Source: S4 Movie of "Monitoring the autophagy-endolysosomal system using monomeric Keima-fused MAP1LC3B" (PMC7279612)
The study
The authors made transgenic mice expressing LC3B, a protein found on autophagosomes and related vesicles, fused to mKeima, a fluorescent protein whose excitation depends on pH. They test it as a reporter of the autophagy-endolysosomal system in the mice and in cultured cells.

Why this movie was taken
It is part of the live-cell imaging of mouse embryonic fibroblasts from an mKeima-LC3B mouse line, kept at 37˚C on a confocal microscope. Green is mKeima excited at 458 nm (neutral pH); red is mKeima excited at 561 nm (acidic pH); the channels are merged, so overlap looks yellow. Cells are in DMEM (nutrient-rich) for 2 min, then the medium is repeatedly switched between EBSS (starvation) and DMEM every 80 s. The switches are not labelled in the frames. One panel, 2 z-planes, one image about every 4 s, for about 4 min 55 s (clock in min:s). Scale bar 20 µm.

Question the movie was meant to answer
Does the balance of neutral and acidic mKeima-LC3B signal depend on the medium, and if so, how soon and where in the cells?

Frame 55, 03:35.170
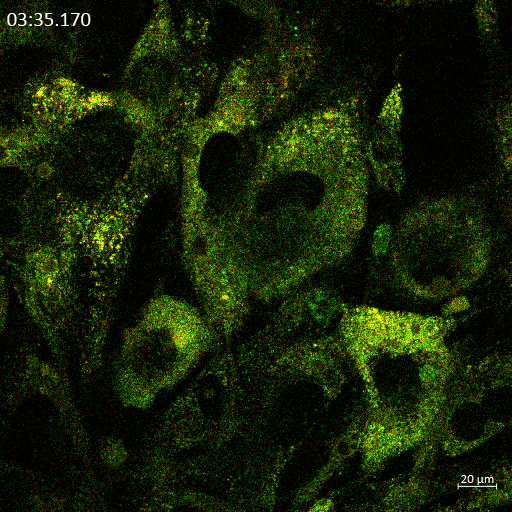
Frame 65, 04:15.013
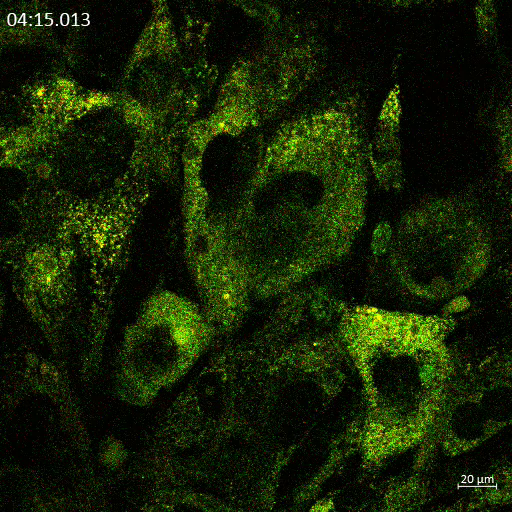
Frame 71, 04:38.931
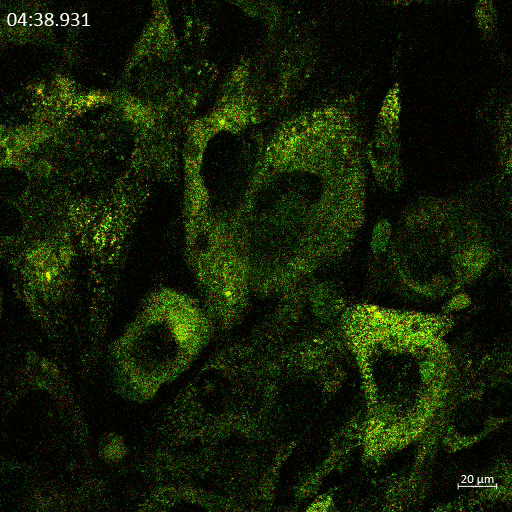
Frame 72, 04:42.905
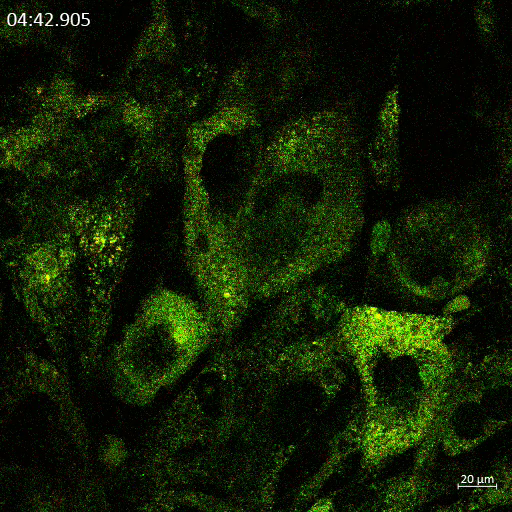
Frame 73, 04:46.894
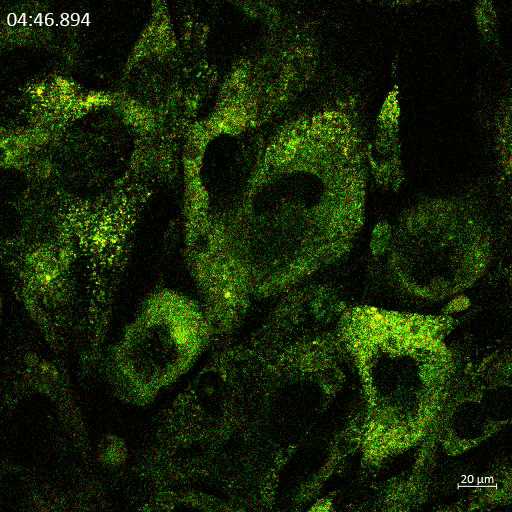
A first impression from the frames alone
Very few puncta stay acidic in the second DMEM step. Seen: almost all puncta that leaned acidic late in EBSS are overlapping to neutral-leaning by 03:35 to 04:15, and only isolated acidic-leaning puncta remain. Known: mKeima resists lysosomal proteases, and fully acidic lysosomes should keep reporting acid when cytosolic pH moves slightly. Inference: most puncta may be unfused autophagosomes, weakly acidic endosomes, or membranes carrying LC3B on their cytosolic face, including LC3 conjugated to single membranes. The few resistant puncta would be the true lysosomal pool. Overlap with surrounding diffuse signal could hide more of them.

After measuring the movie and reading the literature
Puncta change colour together with the whole cell
When starved cells are returned to rich medium, almost every LC3-marked spot turns from acid-leaning to neutral-leaning, but so does every other measurable part of the cells by about the same amount, so the change does not reveal a special group of lysosomes that stay acidic.

No resistant class of puncta could be shown, and the tests that would identify the compartments (LAMP1, lumenal pH, a cytosolic sensor, LC3-conjugation mutants) do not exist here.

The colour loss itself is real. Acid-leaning spots fall from 92.5% in EBSS to 3.7% in the second DMEM step over the field, and from about 98-99% to 0-7% in the three named regions. Spot ratios form one distribution, the reddest tenth returns most or all of the way to the median in the next frame, and after 14-frame averaging no signal-bearing pixel in those regions leans acidic. Small stable ratio differences remain (split-half r 0.41-0.55), and moving puncta could be missed, so this is absence of evidence for a resistant pool rather than proof that there is none.

The shift is field-wide. All 720 tiles with signal redden in EBSS and all 720 turn greener in DMEM, by about 1.05 log2 units whether the tile is smooth or punctate. Two nuclear areas shift by 0.8-0.9. Replacing a medium with itself does almost nothing.

The LysoTracker movie speaks against the reader's inference. Keima spots coincide with LysoTracker 85-89% of the time against about 25% by chance, keep near-first-DMEM LysoTracker in the second DMEM while Keima reads neutral, and switch as fully when LysoTracker-bright as when dim. Most puncta are therefore unlikely to be simply non-acidic, and the dye does not mark a resistant pool. LC3B on the cytosolic face, following a cytosolic pH swing, fits these facts but is inference.

Evidence goes the other way too. In S7 spots shift more than the diffuse signal (1.29 vs 1.01), LysoTracker rises in EBSS, and some cells in S2 and S10 have puncta clearly more acidic than nuclear areas. The authors report larger changes at the inner side of vesicles, which I could not test. Chloroquine does not decide the matter, because it shifted a nuclear and a diffuse area as well.

The paper shows this movie in Figs 7A and 8A, plots the mean in 8C and S5, and shows the LysoTracker result in 7B and S4. It concludes that lumenal pH flips, admits the compartments are undefined, and a reviewer suspected an artefact. The finding as written is mostly there. What I did not find is a comparison with non-punctate areas, which leaves a simpler cytosolic cause open.

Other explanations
1. First reader's reading (mostly unfused or weakly acidic vesicles; resistant ones are the true lysosomes): about 10% as stated. FOR: puncta ratios are near diffuse ones. AGAINST: no resistant class found, most S7 puncta are LysoTracker-positive and dye brightness does not predict resistance. Its cytosolic-face suggestion survives. 
2. Authors' reading, lumenal pH flipping through V-ATPase activity: about 25% as main cause. FOR: LysoTracker overlap and modest rise in EBSS, spot change exceeding diffuse change in S7, inner-side claim, chloroquine response. AGAINST: no dependence on punctateness in 720 tiles, and retention of LysoTracker. Chloroquine also turned a nuclear area (+0.11 to -1.39) and a diffuse cell (-1.13 to -1.97), as against +0.63 to -1.07 for puncta (one area each), so it does not isolate the lumen. 
3. Both cytosol and lumen shift together: about 15%; not separable with this reporter. 
4. Optical or exchange artefact: about 5%. AGAINST: red and green move oppositely, last the whole step, and are absent in S1 and S2. 
Single-membrane LC3 conjugation is one possible reason for a cytosolic face; no test here. Diffuse haze contributes, but locally subtracted spot excess still goes +0.50 to -0.35; compression may spread colour.

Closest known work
Nearest: PMC7279612 (source; passages opened): same movie, same switch, LysoTracker overlap already reported; attributes it to lumenal pH. Left as new: the quantified lack of a resistant class and the equal shift in non-punctate areas. PMC10558291 (passages opened): mKeima fused to a lysosomal membrane protein reads acid only when the lysosome is delivered to another, so mKeima on an acid vesicle need not read acid; no medium switch. PMC11361636 (passages opened): review of LC3 conjugation to single endolysosomal membranes; no such experiment. Not opened, abstract openings only: PMC9385660 (mTORC1 and V-ATPase assembly), PMC9819001 (glutamine ammonium and lysosomal pH), PMC8205096 (stable lysosomal pH). Searches in checks showed no second report of the seconds-scale switch.

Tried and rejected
Resistant acid tail by skew, threshold, frame-to-frame persistence and split time averages: none, though small persistent ratio differences exist. LysoTracker brightness versus resistance in S7: no relation (in EBSS the LysoTracker-dim spots were slightly redder, 1.32 vs 1.09). Exchange artefact, drift, saturation and repeated frames: rejected. S9 drifts too much to follow one vesicle, so the inner-side claim is untested. A check returned nothing and was redone as a check. An earlier claim that isolated red dots are mostly noise was narrowed: a small stable component is present.

